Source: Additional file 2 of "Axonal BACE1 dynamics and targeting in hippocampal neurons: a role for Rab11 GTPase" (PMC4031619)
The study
BACE1 is a transmembrane protease that makes the first cut in amyloid precursor protein on the way to Alzheimer's beta amyloid. The authors use live imaging of fluorescently tagged BACE1 in cultured neurons and brain slices to study its distribution and behaviour in neuronal processes.

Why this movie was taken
It is part of the basic description of BACE1 in axons. Primary mouse hippocampal neurons were transfected with BACE1-YFP and filmed at DIV12 at 37°C on a widefield microscope (60X). One panel shows one axon segment; YFP signal appears dark on a light background. The printed arrow marks anterograde (away from the cell body) as left to right. Coloured arrows added by the authors may mark individual structures. One frame per second, 300 ms exposure; the printed clock runs 00:00 to 03:00 (181 frames), although the caption says 5 min. Scale bar 20 µm.

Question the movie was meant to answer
How does BACE1-YFP signal in the axon behave over time, and does any of it change position, in which direction and in what manner?

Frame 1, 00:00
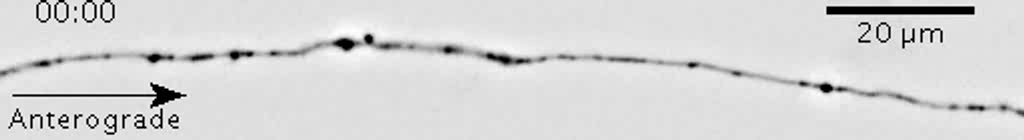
This axon is a supply line. Most of its membrane protein, BACE1 included, is thought to be made in the cell body and delivered, although some translation does occur in mammalian nerve terminals (PMC6231766). BACE1 spans the membrane and therefore travels in vesicles or endosomes. In axons generally, microtubules point their plus ends away from the soma, so kinesins carry cargo anterograde and dynein brings it back. BACE1 works best at acidic pH, so the compartments that carry or hold it influence where amyloid precursor protein can be cut. The movie will test whether BACE1-YFP compartments stay put or travel, and whether they run smoothly, pause or reverse.

At the start, BACE1-YFP fills roughly 140 µm of a thin, unbranched stretch of axon, but unevenly. A weak continuous signal joins many small puncta, probably carriers plus enzyme in the axonal surface or in carriers too small or crowded to resolve. A few much stronger accumulations, including a close pair in the proximal half and a lone one distally, could be varicosities, presynaptic boutons, or clustered endosomes; without a second marker I can't say which. Overexpression may exaggerate them. A single frame cannot separate moving from parked carriers, so these large accumulations will serve as landmarks for judging motion.

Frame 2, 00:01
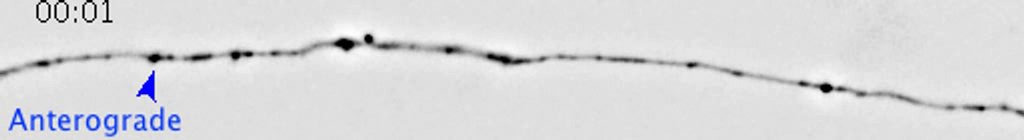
Over this one second the axon's main BACE1-YFP accumulations hold their places. The close pair in the proximal half, the lone distal one and the strong punctum nearer the soma, which the authors now flag as "Anterograde", all stay put to within a few tenths of a micrometre. Fast kinesin-driven cargo in axons typically covers about 0.5 to 2 µm per second, so a steady run by the flagged punctum should already show. A weak signal beyond the lone distal accumulation does shift, by about 1.3 µm toward the soma, a step of the size expected for dynein-driven cargo, though one step cannot establish a run.

The label on the proximal punctum therefore reflects what the authors saw over a longer stretch, not movement visible yet. The BACE1 compartment there is probably paused, with its motors inactive, opposed by dynein or held by a tether. Alternatively, a smaller carrier may be about to leave a stationary cluster that widefield imaging cannot resolve. Later frames can separate these: either the whole punctum leaves, or part of it departs and a residue stays behind.

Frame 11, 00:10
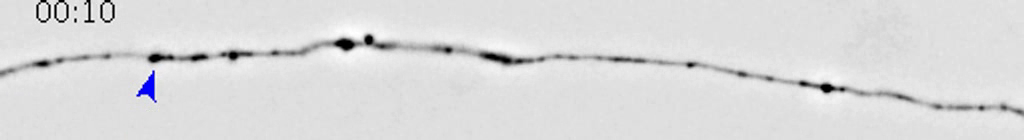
BACE1 is already moving both ways along this axon, in faint carriers that travel between the large stationary accumulations. Beyond the lone distal accumulation, the weak signal continues somaward and merges with that accumulation's distal flank by 00:03. From 00:08 a compact signal leaves the small punctum on the proximal side and covers about 3 µm by 00:10, near 1.7 µm/s. The speed and direction fit dynein. It is probably the same carrier passing through, though a second one could have set out.

Between the close pair and the bend, a weak, elongated BACE1-YFP signal separates from the far side of a small punctum, runs away from the soma and merges with the bend accumulation by 00:10. It covers roughly 4–5 µm at about 0.5 µm/s, too directed for diffusion and probably kinesin-driven. Its stretched shape fits a tubular carrier or several small vesicles in file. The punctum stays behind, so the carrier either budded from it or had only been overlapping it. A second faint signal approaches the same punctum from the proximal side and seems to stall beside it.

The flagged punctum has still not left, which fits a pause, and the close pair and distal accumulation also hold their places.

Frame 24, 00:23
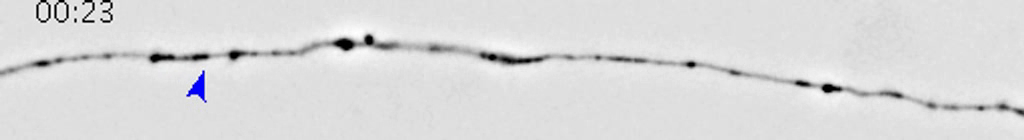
The flagged site now releases a carrier: it is a cluster of BACE1 compartments, and only some of them move. From about 00:12 the punctum stretches distally. A portion then draws away and overlaps the neighbouring cluster by 00:23, leaving a strong residue behind. Following the authors' arrow, it covers about 7 µm, starting slowly, running at nearly 1 µm/s between 00:16 and 00:21, then slowing at the neighbour. That suggests a kinesin-driven run between pauses. A smaller signal travels the other way, leaving the next strong punctum and creeping about 3 µm somaward into the same neighbour by 00:18.

The retrograde carrier proximal to the lone distal accumulation keeps going. It merges with a small punctum around 00:13, emerges on the somaward side by 00:18 at over 1 µm/s, and reaches the next punctum by 00:22. The first punctum stays in place, so the carrier crossed it. The two travelling signals together cover about 10 µm, consistent with dynein interrupted by pauses.

The small punctum between the close pair and the bend also leaves, running anterograde at roughly 1 µm/s and stalling beside the bend accumulation. That accumulation resolves into several puncta, with signal spreading distally, so it too holds separate carriers. The close pair and lone distal accumulation remain fixed.

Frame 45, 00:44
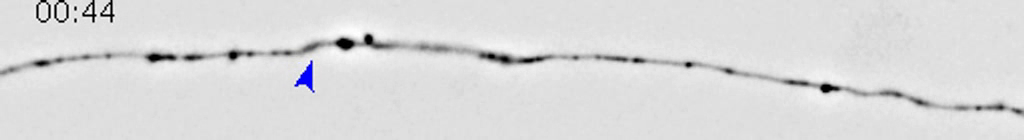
The carrier released earlier passes through stationary BACE1 sites rather than being captured by them. Following the authors' arrow, it creeps for about 3 s, runs to the next strong punctum, overlaps it around 00:30 and reappears on its distal side by 00:34. It continues to just short of the close pair, covering about 15 µm anterograde in 21 s, with stretches near 1 µm/s separated by slower ones. That fits kinesin-driven transport with brief pauses or motor detachment. The punctum it crosses remains. A smaller one just beyond is stronger after the passage than just before, so some BACE1 may have been left there.

A retrograde carrier crosses a site too. The one that reached a small punctum proximal to the lone distal accumulation emerges on its somaward side from 00:24 and covers about 7 µm, at roughly 0.4 µm/s, stopping beside another punctum by 00:43. The crossed punctum stays.

Slower somaward shifts occur elsewhere. Signal in the neighbour of the flagged cluster moves about 2 µm toward the soma between 00:35 and 00:43. The punctum just proximal to the lone distal accumulation weakens as signal builds up about 1.5–2 µm somaward of it from 00:38. The large accumulations hold.

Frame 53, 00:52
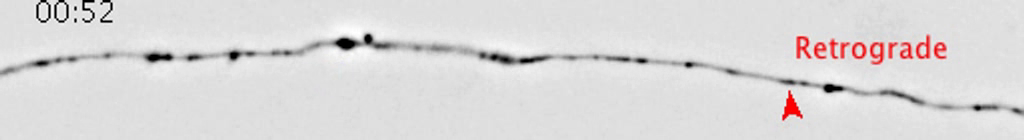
The released anterograde carrier now reaches the close pair and disappears into the signal of its proximal member. It does so in stages: the carrier creeps up the bend as a stretched signal, condenses into a compact spot by 00:47, then covers roughly 2 µm in two seconds and touches the accumulation at 00:49. By 00:51 only weak axonal signal remains behind it. This fits kinesin-driven runs broken by pauses. The carrier could have docked, fused or be passing through unseen; because it crossed an earlier site, only reappearance beyond the pair would settle this.

The authors now flag weak BACE1-YFP just proximal to the lone distal accumulation as "Retrograde". It barely moves from 00:51 to 00:52, so this signal's own return run has not begun. The earlier retrograde carrier rests at the punctum it reached by 00:43, then shifts slightly back distally at 00:51, possibly as kinesin begins to oppose dynein. The distal accumulation, until now a fixed landmark, shifts about half a micrometre distally and lengthens on that side from about 00:47, probably because a compartment within it is moving.

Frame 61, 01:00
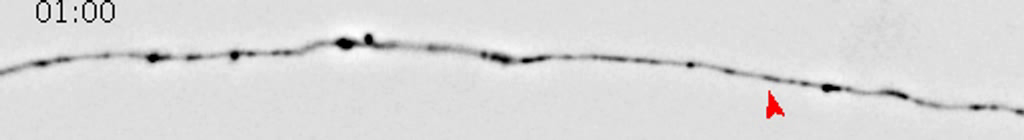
The flagged BACE1 carrier begins its return toward the soma from just proximal to the lone distal accumulation. Until 00:55 the signal does not progress. Its two parts draw together, the proximal one shifting less than 1 µm distally, then separate again. From about 00:57 the leading part pulls away as an elongated streak, covering roughly 2 µm by 01:00, or about 0.7 µm/s, and leaving two faint puncta behind. The direction and speed fit dynein. The small shift the other way beforehand could reflect kinesin and dynein competing on one carrier, or two vesicles jostling. YFP alone does not reveal the cargo's identity or acidity.

The earlier retrograde carrier does the reverse: part of it runs about 2 µm distally by 00:55 and hesitates there, so direction is not fixed for a compartment.

The strong proximal cluster becomes compact because its distal shoulder slides about 2 µm somaward into it by 01:00, a slow, directed move. A weak signal grows on the distal side of the close pair's proximal member from 00:53. It could be the vanished anterograde carrier edging through, but it has not separated. The large accumulations stay fixed.

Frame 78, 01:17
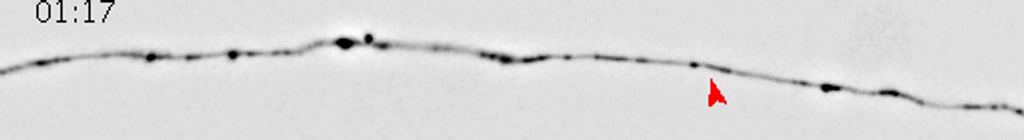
BACE1 carriers now travel in both directions in several parts of the axon. Following the authors' arrow, the flagged retrograde carrier covers about 8 µm in 17 s, averaging near 0.5 µm/s. It creeps at about 0.3 µm/s until 01:06, still elongated, then speeds up to roughly 0.6–0.7 µm/s and merges with a small punctum as one stronger spot at 01:11–01:14. By 01:17 a streak extends from the punctum's somaward side while signal remains at the original site. Persistent one-way progress fits dynein.

The earlier retrograde carrier turns somaward again by about 01:02. Part of it then runs roughly 9 µm from 01:07 to 01:17, near 1 µm/s, crossing a small punctum that persists. If these segments are one carrier, it has come about 40 µm since the start, with pauses and one reversal.

Between the close pair and the bend, a small punctum leaves at 01:00 and runs anterograde for about 8 µm at 1 µm/s, joining the bend accumulation by 01:08, probably drawn by kinesin. Just beyond the close pair, weak signal gathers into a punctum by 01:13. The vanished anterograde carrier could be its source, having crept past both members, but the large accumulations hide any passage.

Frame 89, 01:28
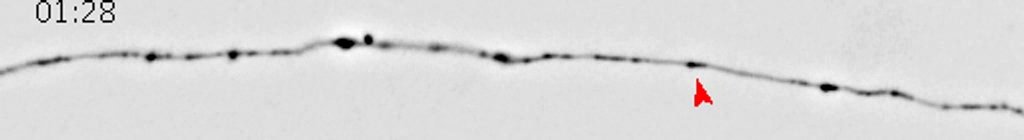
A BACE1 carrier now emerges beyond the close pair. The punctum gathered there stretches at 01:23, and part of it runs about 6 µm anterograde by 01:28, at over 1 µm/s, joining and strengthening a small punctum before the bend. The speed fits kinesin. It may be the carrier that vanished at the pair, delayed by about half a minute, or resident BACE1 released from the site; YFP cannot tell them apart.

The flagged retrograde carrier reaches the next punctum by 01:22. Its front stops there, but its trailing end keeps drawing in until 01:28 at about 0.3 µm/s. The small punctum it overlapped earlier does not stay behind: by 01:22 the signal at that site has dropped to axonal background. So this was not a crossing of a fixed site. The resident compartment was probably carried along, or moved off at the same time.

The elongated cluster beyond the lone distal accumulation sends signal both ways. A faint carrier runs about 3 µm distally by 01:26 and pauses alone. The cluster's proximal part stretches somaward, slowly until 01:24, then separates, leaving a compact residue. The cluster probably held several compartments, or a tubule pulled apart by its motors.

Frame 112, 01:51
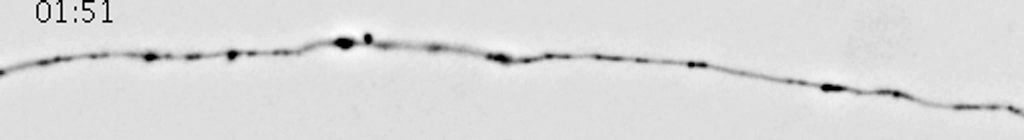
The flagged retrograde BACE1 carrier resumes its run, then turns back. At 01:30 an elongated leading signal emerges on the somaward side of the punctum where it had stopped. It starts at 1 µm/s or more, slows to about 0.2 µm/s, and extends roughly 4 µm beyond the punctum by 01:37, when the authors' arrow ends. Within about 3 s the front retreats some 2 µm. The signal then sits as a shoulder on the punctum's somaward side until 01:50, and at 01:51 it passes to the distal side. Retreat after a slowing run suggests that dynein lost out to kinesin, or that a stretched tubule sprang back from its anchor. A second punctum has also become established just distal to the first, where the carrier's tail had been.

Proximal to the strong proximal cluster, signal moves about 4 µm somaward, mostly after 01:42 at roughly 0.4 µm/s, opening a gap behind it. At the bend, a small punctum on the somaward side shifts about 1 µm distally and joins the accumulation by 01:36, lengthening it. The signal that left the cluster beyond the lone distal accumulation creeps in from about 01:32 and becomes that accumulation's distal shoulder by 01:47. The main accumulations stay anchored.

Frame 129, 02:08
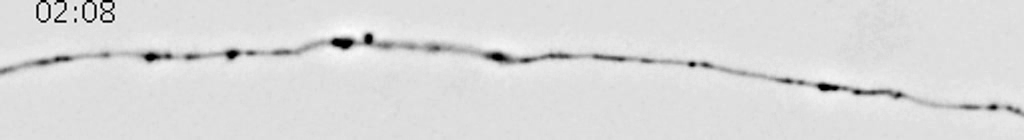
The BACE1 signal that returned to the double punctum now completes a reversal. Its somaward shoulder disappears as a streak emerges on the distal side at 01:52 and runs anterograde for about 10 µm. It starts near 1 µm/s, averages about 0.7 µm/s with a brief pause at 01:57, and joins small puncta just before the lone distal accumulation by 02:06. It probably includes material from the flagged retrograde carrier, now drawn by kinesin, although overlap at the double punctum hides the handover. Both puncta remain.

Beyond the lone distal accumulation, traffic runs the opposite way. Signal on the distal flank of a bright punctum draws in by 01:54. Signal then separates from its proximal side, creeping until 02:00 before stretching somaward at about 0.5 µm/s and merging with a small punctum by 02:05. BACE1 remains at the starting site and along the stretch between, which fits dynein pulling on a tubule or a file of vesicles.

In the proximal axon, a faint carrier runs about 3–4 µm anterograde from 01:52 to 01:55, near 1 µm/s, into the next strong punctum. Signal nearer the soma advances about 4 µm the other way. The large accumulations stay anchored.

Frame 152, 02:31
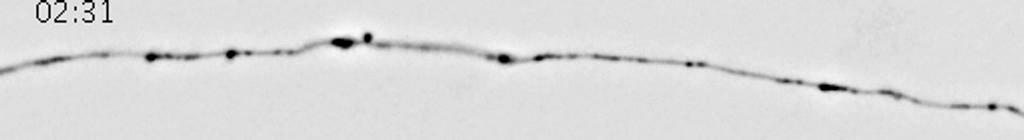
A faint BACE1 carrier leaves the bright punctum beyond the lone distal accumulation and runs anterograde, while other BACE1 nearby creeps somaward. The carrier draws out from about 02:14 and covers roughly 8 µm by 02:27, near 0.6 µm/s, joining signal farther out. A site that had sent BACE1 toward the soma thus also sends it outward, probably by kinesin.

Closer to the accumulation, the small punctum that the retrograde signal merged with by 02:05 does not stay put. Its signal shifts roughly 2 µm somaward at about 0.1 µm/s, and is continuous with the accumulation's distal flank by 02:20. A gap opens behind it by 02:16. Carrier and punctum may have moved together. Slow dynein pulling against kinesin or a tether would fit, as would crowding; joining need not mean fusion. On the proximal side, the anterograde cargo has paused among the small puncta.

The bend accumulation compacts and its centre shifts about 1 µm distally. Around 02:16–02:21, BACE1 just beyond it converges from both sides, one punctum moving distally and another somaward, onto a site about 5 µm past the bend. That is local regrouping with opposite motor directions. The close pair stays anchored.

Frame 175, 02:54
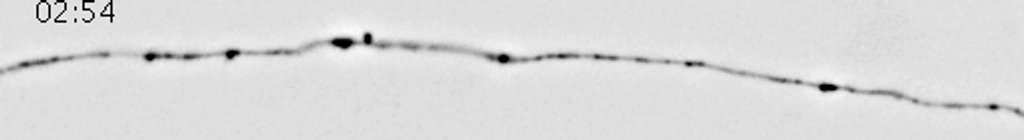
BACE1 in the most proximal stretch of this axon regroups and drifts back toward the soma, in stages rather than as one run. Two elongated signals sharpen into puncta by 02:35, and the distal one becomes stronger at 02:39; a faint carrier also arrives from the soma side by about 02:38. The strongest signal then shifts to the proximal partner by 02:46, while a weaker punctum stays at the distal site. That signal next moves about 1.5 µm somaward by 02:50, near 0.4 µm/s, and slows to under 0.2 µm/s by 02:54. Brief dynein pulling against kinesin or a tether would explain this; a tubule drawn out between two attachment points is also possible.

Just proximal to the lone distal accumulation, the puncta that received the anterograde cargo begin to send BACE1 back. From about 02:48 their somaward edge stretches, reaching just over 1 µm by 02:54.

The lone distal accumulation loses its distal extension and becomes compact by 02:35, so the BACE1 that crept up to it was probably drawn into the cluster, though fusion is unproven. The bend accumulation keeps a small proximal shoulder, and the signal just beyond it spreads distally. The close pair stays anchored.

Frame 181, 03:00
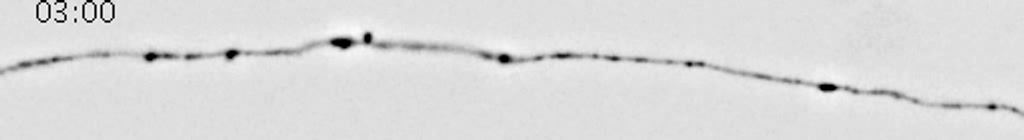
A BACE1 carrier sets off toward the soma as the movie ends. The small puncta just proximal to the lone distal accumulation, where anterograde cargo had stopped, had begun to stretch somaward. The front holds until about 02:56, then advances about 2 µm by 03:00, at roughly 0.5 µm/s, leaving weaker signal behind. Direction and speed fit dynein. It could be the same cargo reversing again or a resident compartment leaving. Elsewhere the strong proximal cluster, close pair, bend accumulation and lone distal accumulation hold their places. In the most proximal stretch the somaward drift stops, and the signal becomes slightly weaker and more even.

Across the three minutes, most BACE1-YFP stayed in anchored clusters, while a minority travelled both ways in short runs, mostly at 0.5–1 µm/s and briefly faster, broken by pauses and reversals. That fits kinesin- and dynein-driven carriers that can cross, leave, join or stall at resident sites. The anterograde carrier that vanished at the close pair may have edged through, since a carrier later left the far side, but continuity was hidden. YFP alone cannot show whether these compartments are acidic or cutting amyloid precursor protein.

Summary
Most axonal membrane protein is thought to be made in the cell body, so BACE1 largely arrives in membrane carriers, in axons generally moved outward by kinesin and back by dynein. Most BACE1-YFP here sat in clusters that held their places for three minutes, though some changed shape. A minority travelled between them, both ways from the first seconds. A retrograde carrier beyond the lone distal accumulation appeared to pass it by 00:08, crossed two puncta, paused and reversed briefly around 00:51, then ran on until 01:17, about 40 µm in all if its segments are one carrier. The flagged anterograde carrier left the proximal cluster from about 00:12, crossed the next punctum around 00:30 and disappeared into the close pair by 00:51; a carrier left the pair's far side at 01:23. The flagged retrograde carrier departed around 00:57, overlapped a punctum that then left its site, extended to its farthest point by 01:37 and turned back. From 01:52 its signal probably ran anterograde for 10 µm. Later traffic was fainter but continued, with a new somaward run in the last seconds.

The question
BACE1-YFP signal does change position, in both directions, but only a small part of it at any time. Carriers move in short directed runs, mostly 0.5–1 µm/s and briefly nearer 2 µm/s, interrupted by pauses, slow creeping, overlap with stationary clusters and reversals. Tagged BACE1 in sympathetic axons averages about 1.4 µm/s anterograde and 1.3 µm/s retrograde, with anterograde movement depending mainly on the kinesin KIF1A (PMC5132087), so the faster runs here fit. The close pair and lone distal accumulation show the stationary pool. The movie answers direction and manner clearly for this axon segment. It answers only partly how much BACE1 moves and where carriers end up, because widefield imaging merges overlapping compartments, the construct is overexpressed, and one axon gives no population statistics. Motor identity is inferred from direction and speed.

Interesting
1. Moving carriers met resident BACE1 sites with different outcomes. The flagged anterograde and early retrograde carriers crossed puncta that stayed. The flagged retrograde carrier overlapped one whose signal then left, as if carried along. Both outcomes are well supported; exchange or fusion is a guess. In the paper's companion movie of another axon, many stationary BACE1 structures coincide with synaptophysin, so some sites here may be presynaptic. Photoactivating BACE1 in one carrier, with synaptic and endosomal markers, would test exchange.

2. Compartments reversed, and clusters sent signal both ways, as the one beyond the distal accumulation did around 01:21–01:28. Opposing motors on one carrier or stretched tubule would explain this; separate vesicles in one cluster could look similar. The movements are fairly certain, the mechanism is not. Super-resolution live imaging, with kinesin or dynein inhibited, could distinguish these.

3. The anterograde carrier vanished at the close pair, signal gathered beyond it by 01:13, and a carrier left there at 01:23. Slow passage is plausible, but capture followed by release of resident BACE1 fits equally, so confidence is low. Bleaching that site and counting arrivals and departures, alongside a pH sensor and APP label, would test whether the site delays BACE1 and favours cleavage.

